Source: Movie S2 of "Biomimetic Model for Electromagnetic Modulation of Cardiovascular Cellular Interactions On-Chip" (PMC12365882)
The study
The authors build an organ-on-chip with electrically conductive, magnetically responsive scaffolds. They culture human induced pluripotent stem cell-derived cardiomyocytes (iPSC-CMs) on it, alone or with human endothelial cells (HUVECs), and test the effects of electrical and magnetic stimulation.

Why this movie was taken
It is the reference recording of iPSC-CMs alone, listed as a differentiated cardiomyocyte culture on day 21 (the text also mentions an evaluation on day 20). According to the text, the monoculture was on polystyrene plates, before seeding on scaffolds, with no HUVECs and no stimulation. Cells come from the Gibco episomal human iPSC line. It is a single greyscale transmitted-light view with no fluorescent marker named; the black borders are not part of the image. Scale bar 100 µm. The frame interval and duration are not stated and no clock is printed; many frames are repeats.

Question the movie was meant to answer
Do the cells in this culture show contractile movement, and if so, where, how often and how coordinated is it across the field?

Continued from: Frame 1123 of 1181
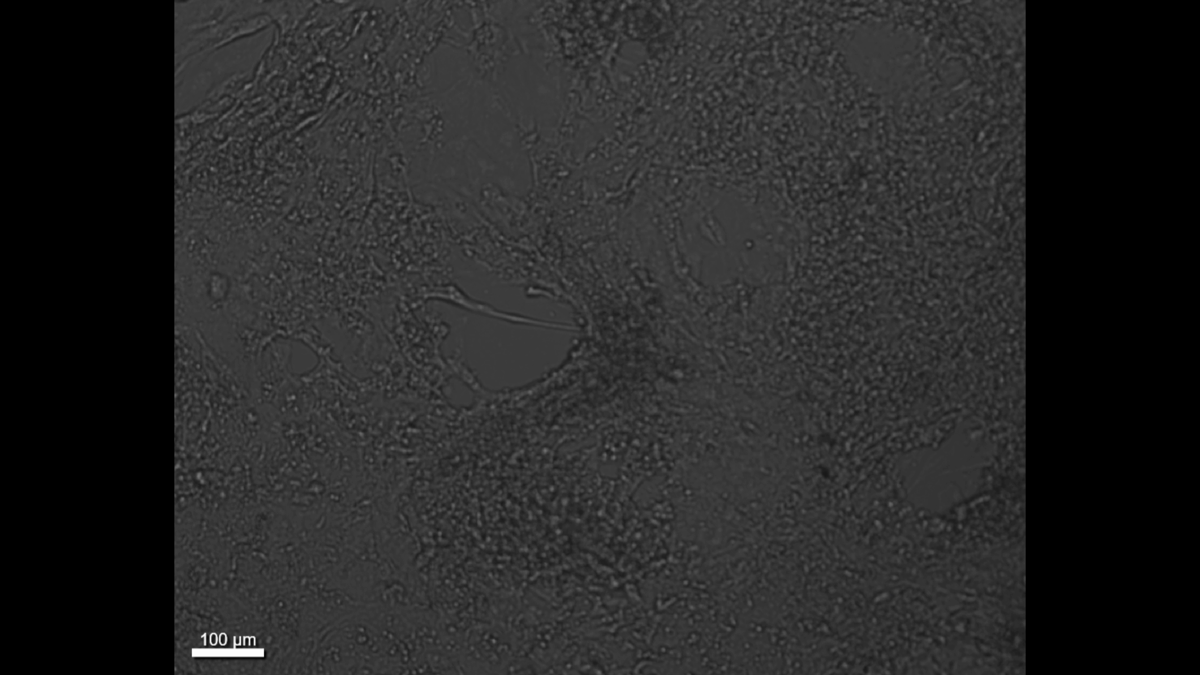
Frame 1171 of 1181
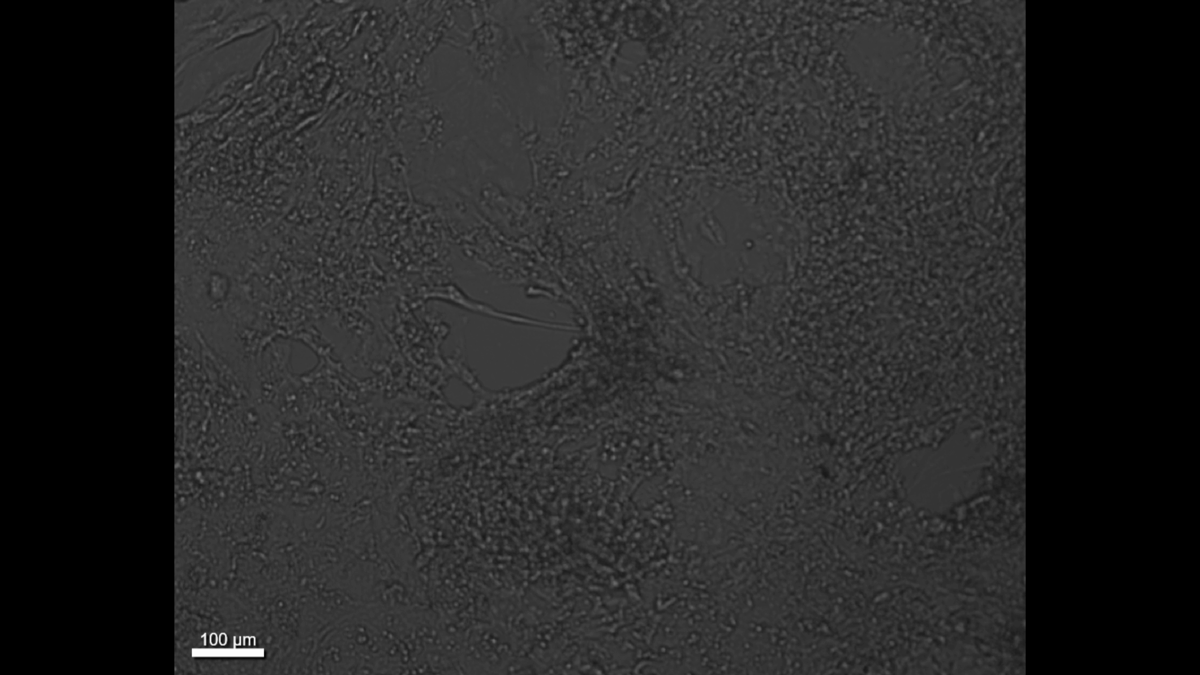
The cardiomyocytes remain at rest. In the densely packed sheet away from the strand, the granular cells keep their spacing, the second opening keeps its rim, and the elongated cell and small dark body in the thin patch hold their places through frame 1171. The strand stays straight and anchored to the dense cluster.

The last half-contraction fell near frame 1027, and the spacing of about 177 frames would put the next near frame 1204, so a quiet sheet is what the rhythm predicts. The evidence for contractility across the movie is six complete contractions, near frames 144, 319, 499, 675, 848 and 1027, preceded by the relaxation of an earlier one. Separate regions beat together each time, which points to a functionally coupled sheet despite its gaps and thin stretches; the true rate stays unknown without a clock.

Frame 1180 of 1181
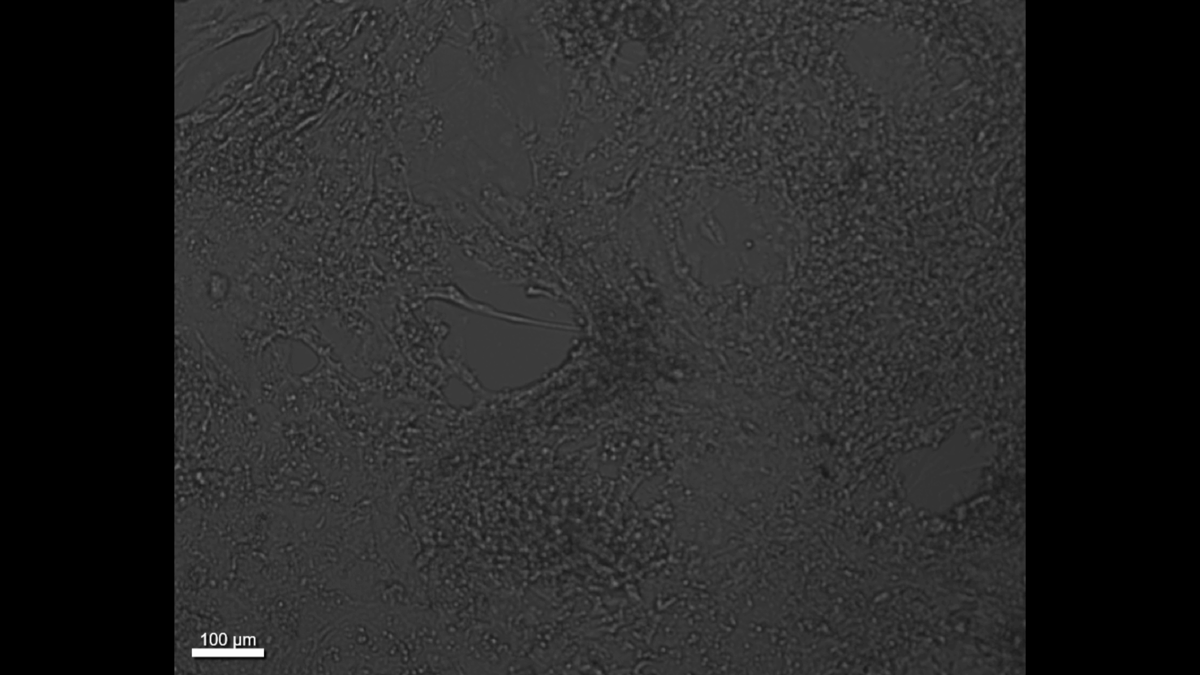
The cardiomyocytes show no further movement before the recording ends. The granular cells of the dense sheet keep their positions around the thin patch, where the elongated cell and small dark body stay put, and the strand remains straight at its anchorage. The sheet is probably in late diastole, with few cross-bridges attached and pacemaker-like cells still short of threshold, since the next beat would be due only after the final frame.

The tissue ends in nearly the same resting shape it took after its first relaxation, so repeated contraction has not visibly shortened, detached or remodelled it.

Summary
In iPSC-cardiomyocytes generally, depolarisation admits calcium, myosin shortens the cell, gap junctions spread the excitation, and calcium removal lets the cell relax. Here the cardiomyocytes form a patchy sheet, with dense granular regions separated by flat stretches and gaps, and it beats steadily. The first frame catches it just past the peak of a contraction, which relaxes by about frame 19. Six complete contractions follow, half-risen near frames 144, 319, 499, 675, 848 and 1027. Each lasts about 50 frames from first movement to rest and is followed by a still diastole of roughly 125 frames, so the tissue is relaxed for about 70% of the cycle. The pattern and size of movement are almost identical from beat to beat, nearly 4 µm at the lower rim of the large gap, and the resting shape hardly changes. The movie ends before the next beat is due. The overlaid circle and mouse pointer suggest a screen recording, and no real times are available.

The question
The cells contract, regularly and across most of the field. Where: displacement is largest at the large gap's rim (nearly 4 µm), the cluster's far side (about 3.3 µm) and the outer part of the distant sheet (almost 3 µm), and exceeds 1 µm over a little more than a third of the field. One empty-looking corner, the flat patch between the cluster and the distant sheet, and the aligned corner bundles move about 0.4 µm or less as a whole. Regions move in different directions, so this is not stage drift. How often: beats come every 173 to 179 frames, steady within the roughly six-frame image refresh. The rate in real time is unknown; if playback were real time, it would be about 10 beats per minute at 30 frames per second or 20 at 60, and single iPSC-cardiomyocytes have been measured at 12 to 66 (PMC3984432). How coordinated: separate regions start within about one image update of each other in every beat, so contraction is synchronous at this resolution, but relaxation is staggered. The circle sometimes changes just before a beat, but also without one and after one has begun, so pacing is unlikely and the rhythm is probably spontaneous.

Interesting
First, relaxation has a fixed order. The distant sheet releases about 10 frames before the gap's rim and the granular patch beyond the gap, in every beat, although all contract almost together. Late regions may have longer action potentials or slower calcium removal, or they may stretch neighbours that have already let go. In other iPSC-cardiomyocyte sheets, relaxation also starts in its own region instead of following excitation (PMC7511828). Confidence in the order is high, in the cause low. Voltage and calcium imaging with motion tracking in each region would separate these.

Second, the large gap narrows by about 3% in each contraction as its rim and the cluster's edge move into it. The strand's anchored end moves about 3 µm, bringing the strand's ends roughly 2 µm closer (about 1% of its length), so contraction unloads the strand and relaxation draws it out again. A free edge may be pulled along itself, as a purse string would, or pushed by shortening cells behind it; I am fairly sure of the motion, unsure of the cause. Traction-force maps of the rim, or laser cuts along it and through the strand at rest and at peak, would test this.

Third, the aligned corner bundles move only about 0.4 µm in each beat, perhaps towed by neighbours. They may be fibroblast-like cells, uncoupled cardiomyocytes or firmly anchored ones; low confidence. Calcium imaging followed by staining for cardiac troponin T, vimentin and connexin-43 would show whether excitation reaches them and what they are.

